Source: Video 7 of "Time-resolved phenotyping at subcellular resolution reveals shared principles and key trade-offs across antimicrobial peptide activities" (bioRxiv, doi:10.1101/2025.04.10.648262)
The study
The authors use time-lapse microscopy and microfluidics to follow how natural antimicrobial peptides and synthetic mimics act on Escherichia coli, in single cells, dense populations and biofilms.

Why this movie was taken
It is part of the tests on dense populations with peptide delivered from one side. E. coli strain CJW7845 (MG1655 background) grows in wide trenches (7 µm wide, about 34-38 µm deep, 1.29 µm high). The trenches open at the top into a feeding channel with constant medium flow, which also removes excess cells. The peptide LL-37 (2X MIC) is added to the flowing medium with 5 nM SYTOX Green; the label "+ LL-37" is printed in the later frames. Six trenches are shown side by side. Grey is phase contrast; green is SYTOX Green, a nucleic-acid dye that marks cells with permeabilized membranes. The strain's own fluorescent proteins are not shown. The printed clock, apparently h:min, runs from 00:00 to about 09:28. A scale bar is drawn; its length is not given.

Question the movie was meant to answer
Where along the trenches, and when, do cells take up SYTOX Green during LL-37 exposure, and what happens to the population over time?

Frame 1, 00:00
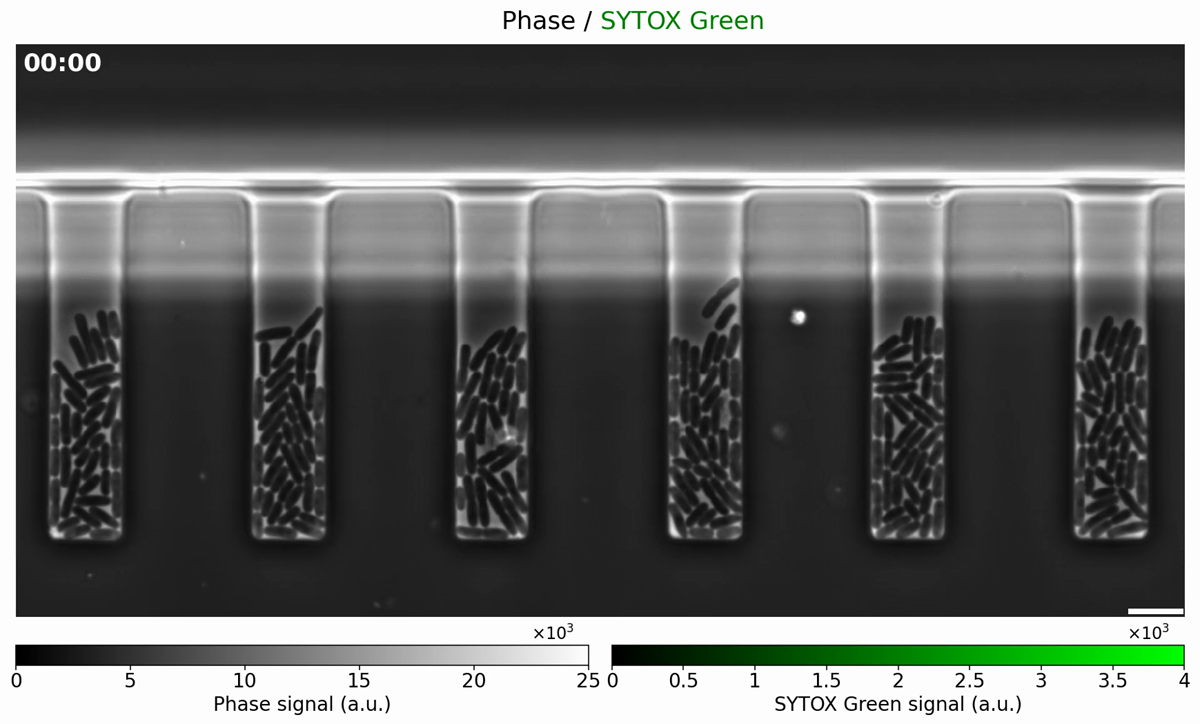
Six dense populations of *E. coli* grow in dead-end trenches whose 1.29 µm height holds them in roughly a single layer. Nutrients diffuse in from the flowing channel. As cells elongate and divide they push their neighbours toward the mouth, where the flow carries off the excess, so a trench can hold a growing population for hours.

The experiment will bring LL-37, a cationic human cathelicidin, in through the same opening. In other work LL-37 binds the anionic lipopolysaccharide, crosses the outer membrane and permeabilizes the inner one. Dying cells can also retain large amounts of peptide, so cells near the mouth might soak it up and shield those deeper in. SYTOX Green will test this, because it reaches DNA and fluoresces only once the envelope is breached.

The populations are still untreated: no LL-37 label is shown. Nearly all cells are phase-dark, intact rods with no visible SYTOX signal, so their membranes are excluding the dye. They pack the inner two-thirds or so of each trench and leave the mouth region mostly empty, so the populations probably still have room to expand. A pale, irregular patch among the cells of the third trench may be remains of a lysed cell, but it carries no SYTOX signal.

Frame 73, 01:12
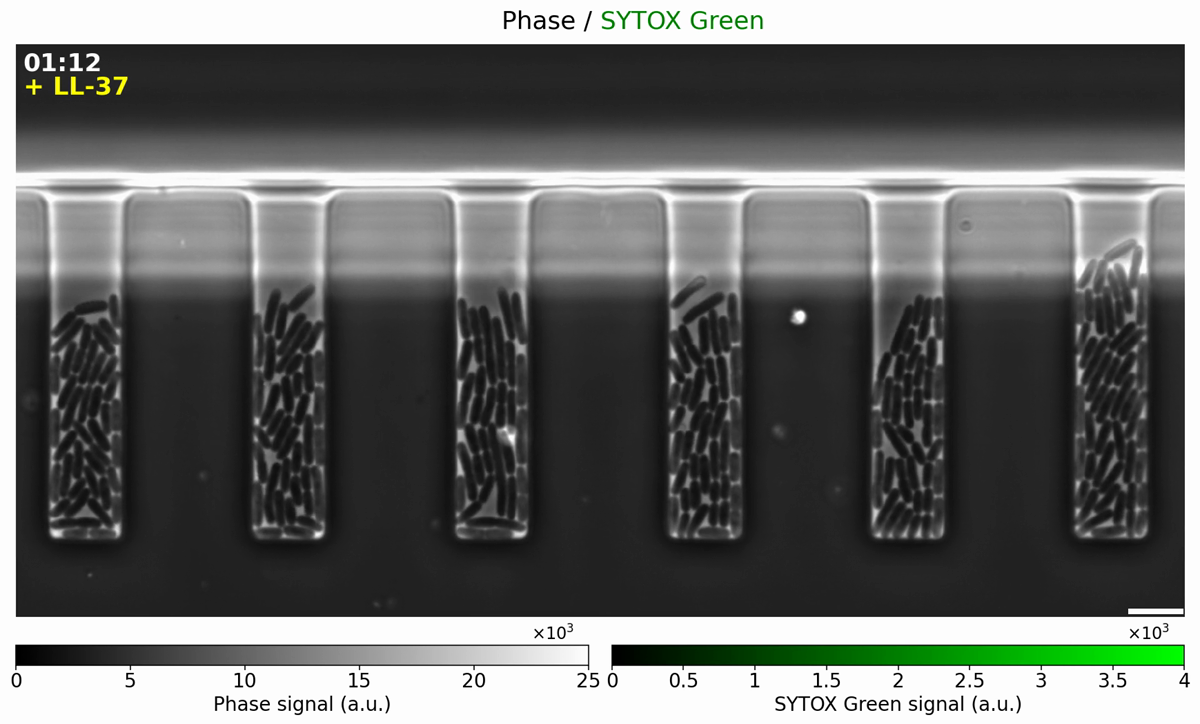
The populations keep growing and shedding cells even though the feed has been labelled as carrying LL-37 since 00:23. In the sixth trench the front of packed rods climbs several micrometres between 00:24 and 01:12, with one setback near 00:36, so growth continues after the switch. In the second, rods reach the mouth by 00:36, then the outer cells are gone by 00:48, probably swept into the channel. This corrects my earlier reading: the empty mouths probably reflect recent shedding as much as unused room.

No cell shows SYTOX signal, even at the exposed front, so there is no sign yet of inner-membrane permeabilization. Rods near the mouth look paler only because of the bright optical band there. On freely exposed single cells, LL-37 at 1X MIC opens essentially all inner membranes within about 15 minutes [PMC6338858], so the silence here probably means that less peptide has reached each cell. In a companion movie of this study that images LL-37, peptide becomes visible in the channel only about 10 minutes after the label, so delivery explains part of the delay. Binding to many cells at once and the shedding of peptide-loaded ones could explain the rest. The bright patch in the third trench stays put as cells rearrange around it, consistent with trapped debris.

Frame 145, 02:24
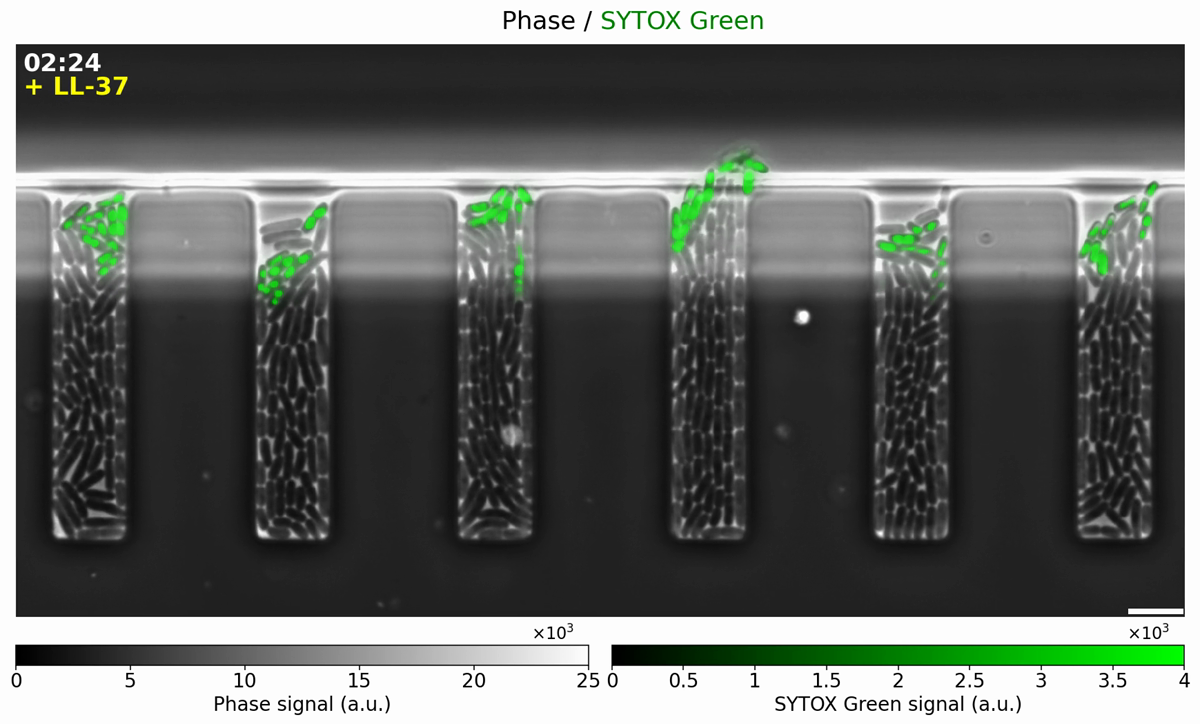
LL-37 is now breaching inner membranes, but only in the outermost cells. The first rod takes up SYTOX at the front of the sixth trench at 01:15, 52 minutes after the peptide label, followed by the second and fourth at 01:18, the fifth near 01:27, the first at 01:31 and the third at 01:37. The dye fills compact spots inside the rods, probably nucleoids.

Most permeabilized cells accumulate as a cap instead of washing away, perhaps because peptide or leaked DNA glues them together. Below, SYTOX-negative cells keep growing, pack the trenches more tightly and push most caps outward; by 02:24 the fourth cap protrudes into the channel. In the sixth, growth has also produced an abrupt release: between 01:58 and 01:59 the packed rods loosen and a gap opens beside the stained cells, which stay lodged at one wall. Killing is not advancing inward faster than growth pushes back.

This fits dead cells soaking up LL-37 and shielding those behind, though peptide is not imaged here. Dead-cell DNA could also deplete the 5 nM dye, but continued growth argues that the inner cells are mostly alive. Some unstained rods sit outside the second cap, so exposure alone does not set the time of death.

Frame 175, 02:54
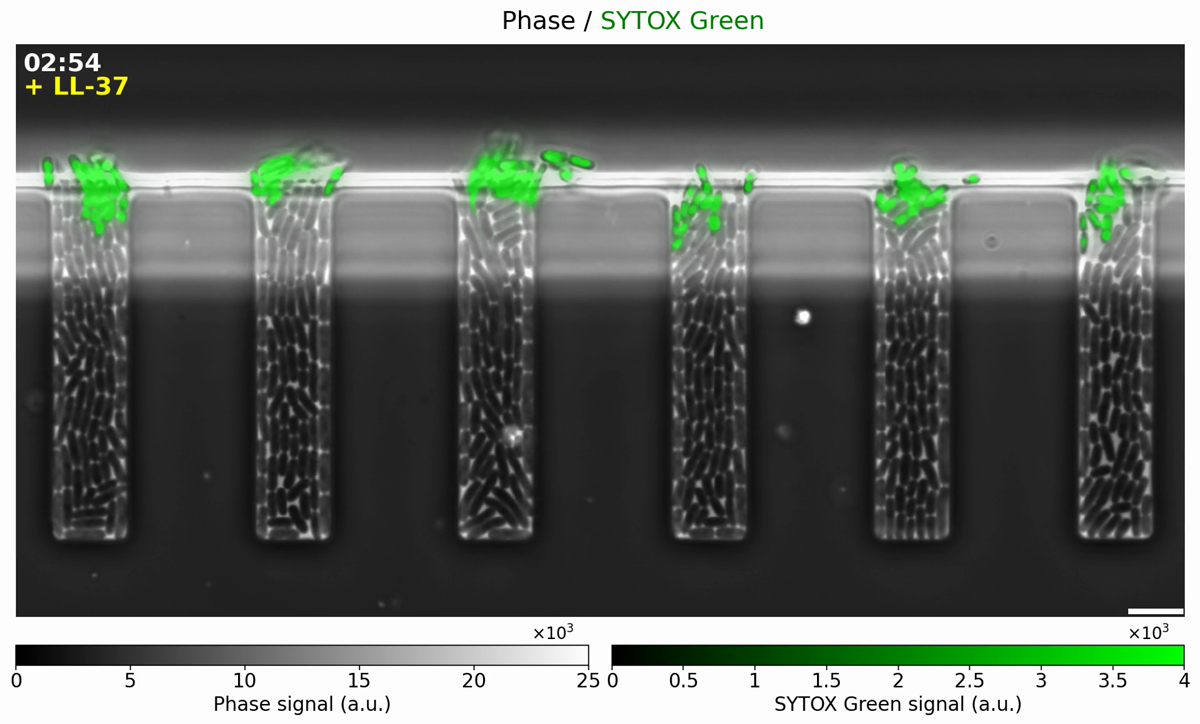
Growth is now pushing the zone of killing outward. SYTOX-negative rods keep the trenches packed and drive the permeabilized caps of the first, second, third and fifth trenches to or beyond the mouth. The last step is sudden: after half an hour of gradual advance, the second and third caps jump into the channel between 02:53 and 02:54, leaving unstained rods at the mouth, as if growth pressure had overcome their hold. Stained cells along one wall of the third are carried out by about 02:35.

The caps also become denser. Most of the unstained rods outside the second cap take up SYTOX by about 02:34, so they were probably late rather than spared, which weakens my earlier point about exposure. The caps blur as they reach the channel, probably because cells stack there out of focus.

Flow does not simply clear them. The fourth loses its protruding cells between 02:24 and 02:25, and in the same minute the rods below spread apart, a release like that of the sixth at 01:59; yet stained rods outside the third hold position from 02:34, which supports adhesion. The fourth cap stays lodged against one wall while unstained rods pack beside it, so shielding and outward growth may both be limiting LL-37's reach.

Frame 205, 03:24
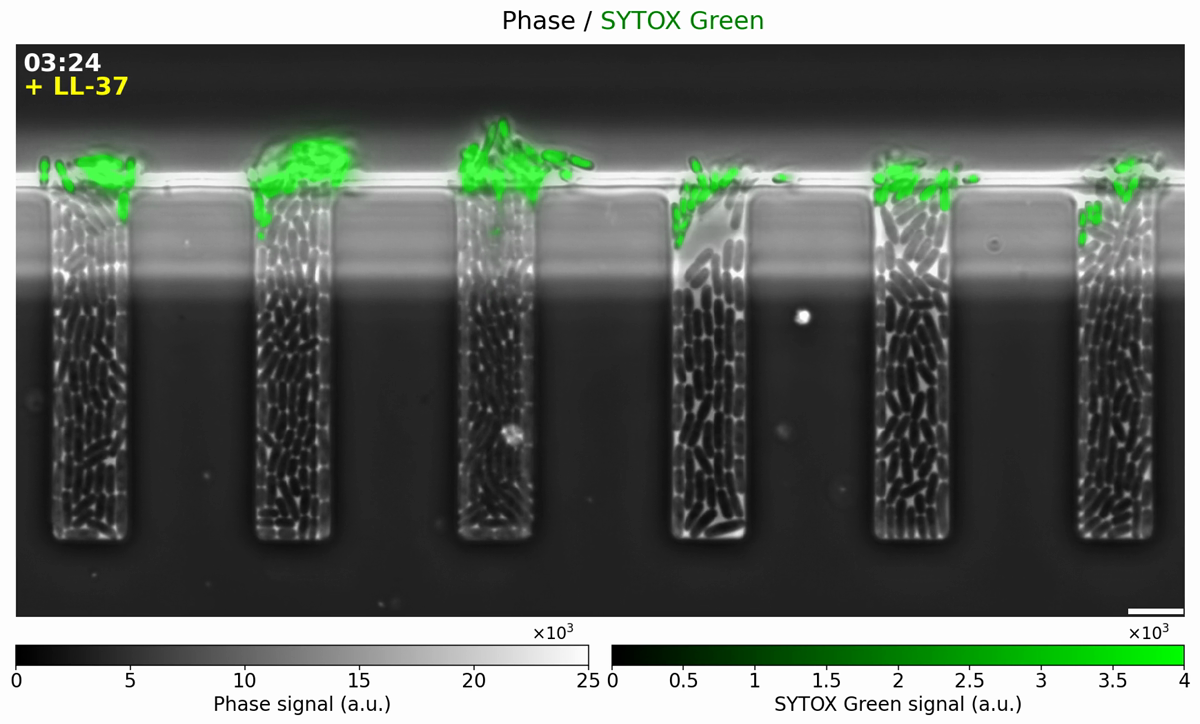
The dead caps now act as leaky plugs, and growth behind them builds crowding that escapes in bursts lasting a minute or less. The fifth population is tightly packed at 03:10 and abruptly loosened at 03:11, with spaces between the rods and a gap under the cap that cells largely refill by 03:24. The second loosens more mildly at the same time, the sixth sheds most of its clump of dead cells around 03:12, and the fourth opens a gap between 03:21 and 03:22. Many unstained rods were probably expelled into the channel, since neither growth nor death could thin a trench within a minute. The third remains tightly packed, its rods perhaps squeezed and tilted.

Most caps reattach or stay stuck through these releases, and the second and third enlarge in the channel, which supports adhesion. Shedding is therefore intermittent rather than a steady outward push.

LL-37 still makes little headway: a few wall-side rods in the second take up SYTOX, and one or two stained rods lie below the third cap from about 03:02, the deepest roughly 10 µm inside the mouth. Opening the fourth and fifth brings no visible wave of staining, but minutes may be too short to test shielding.

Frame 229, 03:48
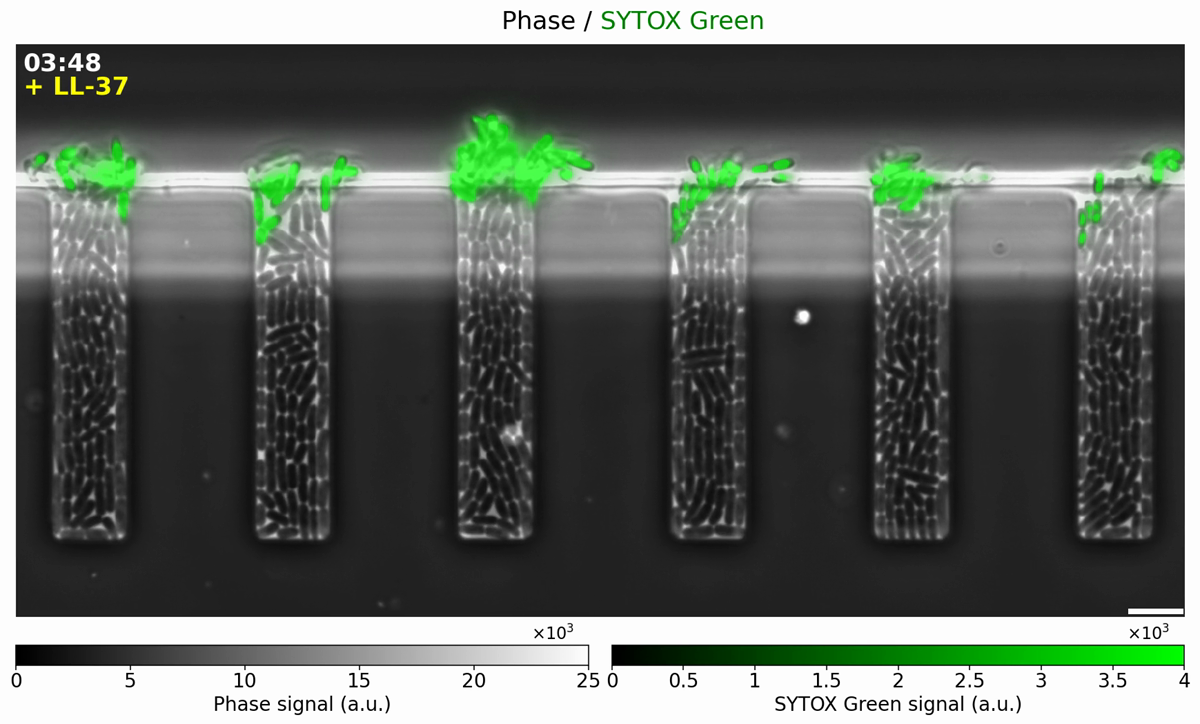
The populations shed their plugs and quickly regrow behind them, while killing stays confined to the mouth. Between 03:24 and 03:25 the second trench loses most of its cap; the rods below loosen in the same minute and leave a gap, as if stored growth pressure had been released. A few permeabilized cells stay stuck to the walls. SYTOX-negative rods advance into the gap, are lost again at about 03:36, and refill most of it by 03:48; those in the fourth close theirs by about 03:32. The inner cells remain vigorous.

More than 20 minutes with a much-reduced cap adds only a few stained rods along the walls of the second trench, and none deeper inside. An intact thick plug is therefore not needed minute by minute for survival, although the first deaths took nearly an hour, so slow peptide loading remains possible.

The third packing loosens at 03:27, and its faint stained rods disappear from the interior in the same minute, so they were probably squeezed out rather than marking advancing killing. Its cap persists and thickens, so pressure can ease without losing the plug. The sixth loses its clump in the channel by 03:38.

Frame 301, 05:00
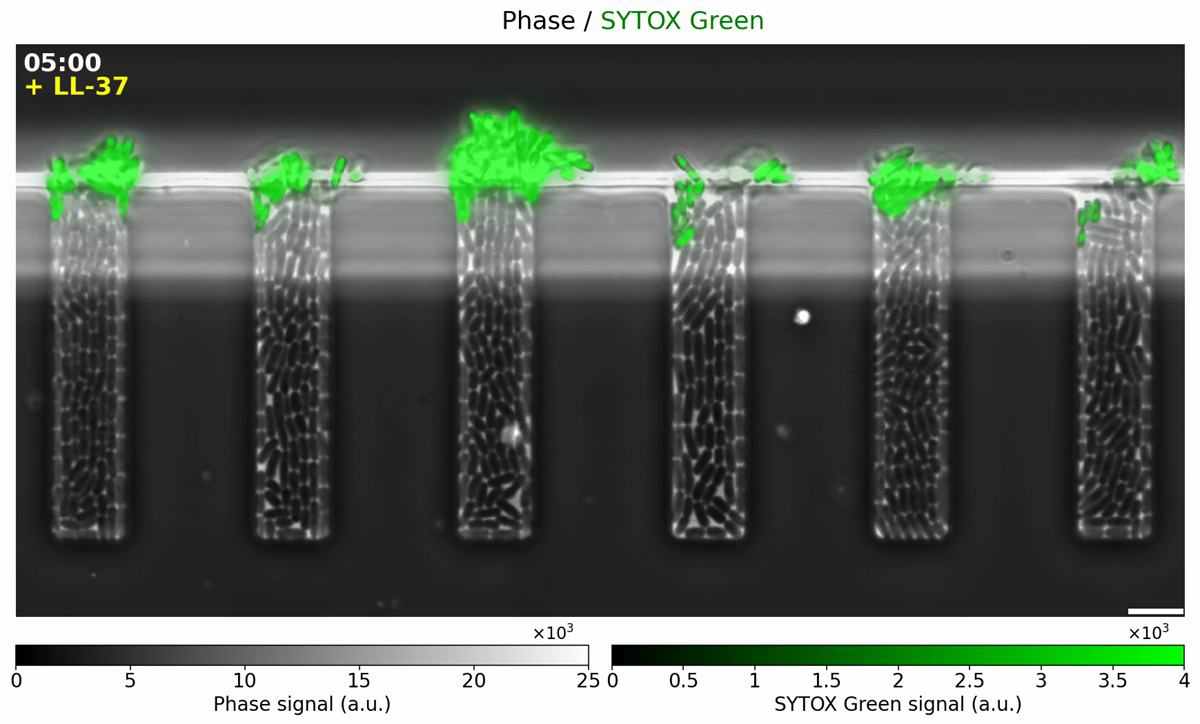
The populations reach a rough steady state: growth replaces cells lost at the mouth, while LL-37 still kills only there. Losses come as repeated small bursts. The fourth opens at 03:53, 04:26 and 04:54 and repacks in between; the second opens a gap beneath its cap at about 04:21 and refills it by 04:36; the third opens a gap beneath its thick cap at 04:39 and closes most of it by 05:00. Each trench keeps its own timing, which points to pressure built locally by growth rather than a shared surge of flow.

The sixth sharpens the shielding question. For 72 minutes it carries only a few wall-side stained rods and a variable clump beside its mouth, yet its inner rods stay SYTOX-negative. That is longer than the first deaths took, so slow loading alone explains less. Outward growth may expel rods before they accumulate a lethal dose, though peptide binding upstream or nearby remains possible.

A dark rod pushed out of the third cap by about 04:14 stays unstained until 04:35 and is brightly stained at 04:36, so an exposed cell can die within about 20 minutes, its membrane opening almost at once. The third cap also extends slightly along one wall. Outside the fourth, a loose clump of mostly unstained rods washes away by 04:23, leaving pale, SYTOX-negative material that may be emptied cells, so SYTOX could undercount older dead.

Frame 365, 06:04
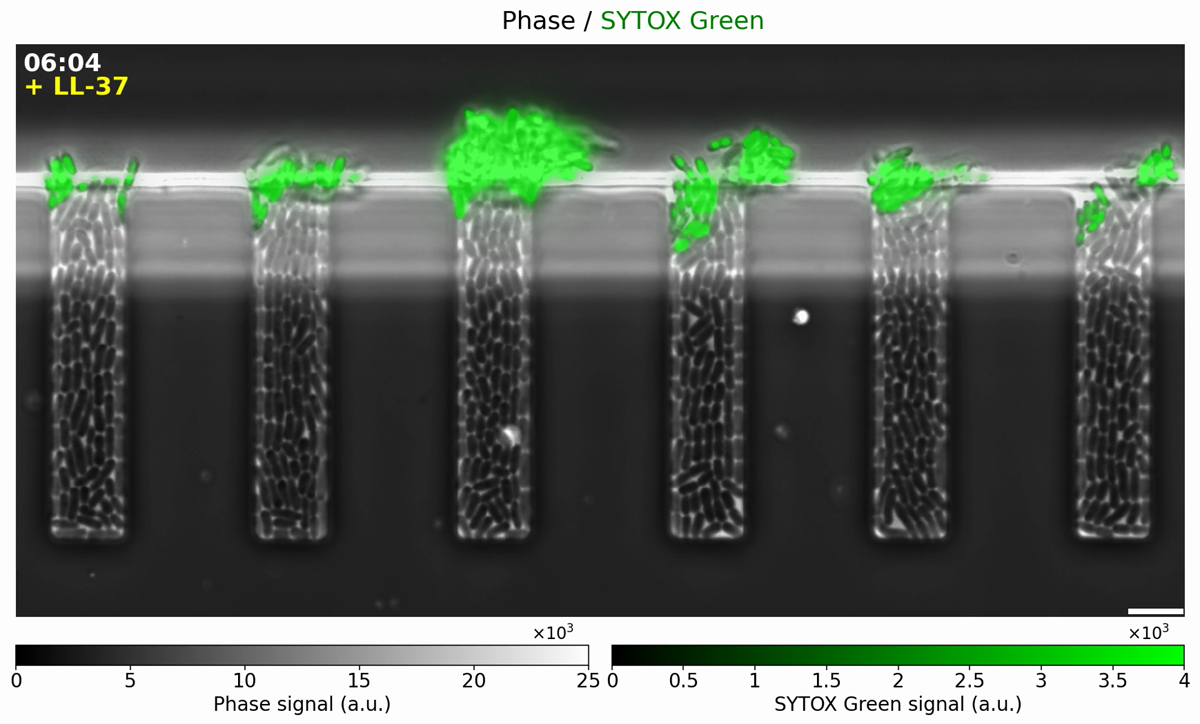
After more than five and a half hours of LL-37, the inner populations still exclude SYTOX and keep growing, while turnover stays concentrated at the mouths. In the first trench, dead cells merge into one broad cap by 05:43. At 05:48 the rods below abruptly spread apart as the cap lifts off and shifts along the channel, and by 05:50 most of it is gone: a plug dislodged in the same minute as the pressure behind it was released. A second loosening by 05:53 leaves a gap under the mouth, which SYTOX-negative rods refill by 06:04. A few stained cells remain along the walls and a thin stained row spans the mouth, perhaps the start of a new cap.

The fourth trench shows LL-37's clearest gain. Its wall-side strip of permeabilized rods widens to about half the trench, mostly after 05:32, but hardly deepens. Adjacent rods have probably died there, where lodged cells escape outward flushing, though some crowding together of dead cells could contribute. Its clump in the channel also grows, consistent with expelled cells sticking and dying. The sixth trench still lacks a full cap, yet its interior stays unstained, so a local plug is not essential for survival.

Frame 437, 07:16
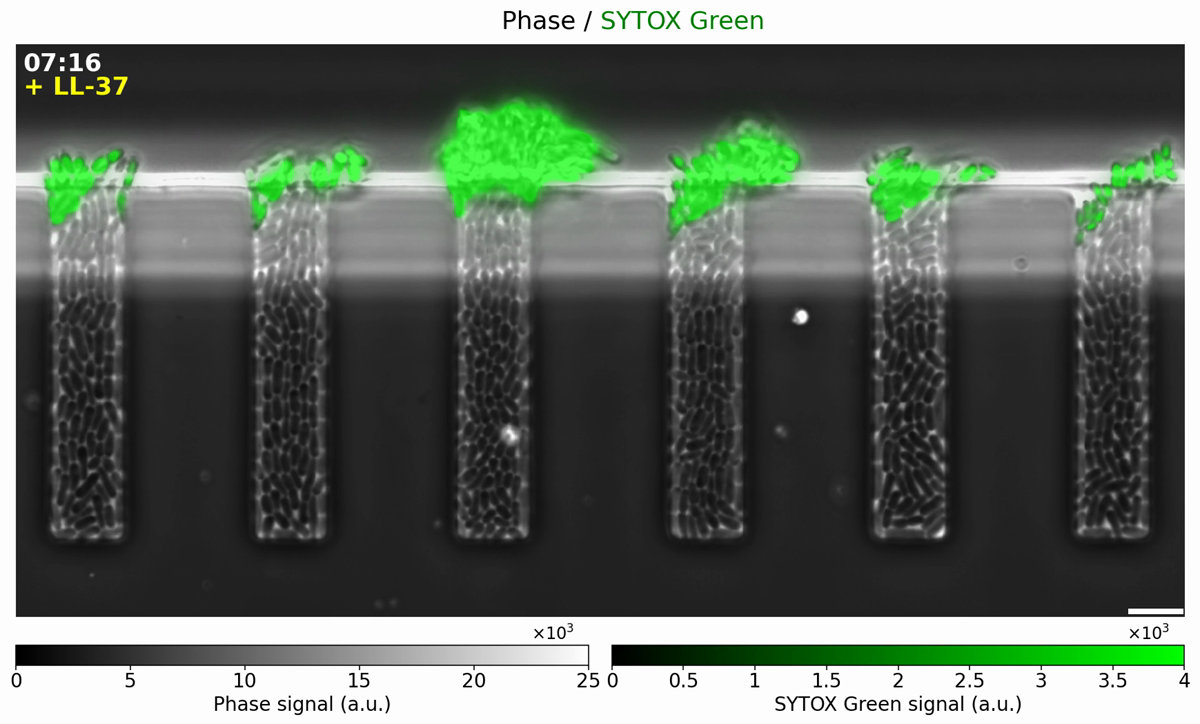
Growth has undone LL-37's apparent gain in the fourth trench: the lodged strip of permeabilized rods is pushed back toward the mouth, mostly between 06:04 and 06:40, and joins the channel clump as one continuous wedge. The strip I called a gain was therefore temporary. Unstained rods beneath it lie obliquely, pointing toward the free side, as if growth both shoves the dead mass outward and escapes around it.

The first trench opens again at 06:16, with sparse rods in its outer third, and is packed by 06:28. Its dead cells then rebuild a wedge against the same-side wall as in the fourth and fifth. Channel clumps mostly trail toward the opposite side, probably downstream, so flow may help set where dead cells lodge and live ones leave.

By 07:16 a thin stained row links the sixth's wall cells to its outside clump. The third cap barely changes, and its inner rods stay SYTOX-negative. Over an hour more of exposure brings no lasting inward advance of killing.

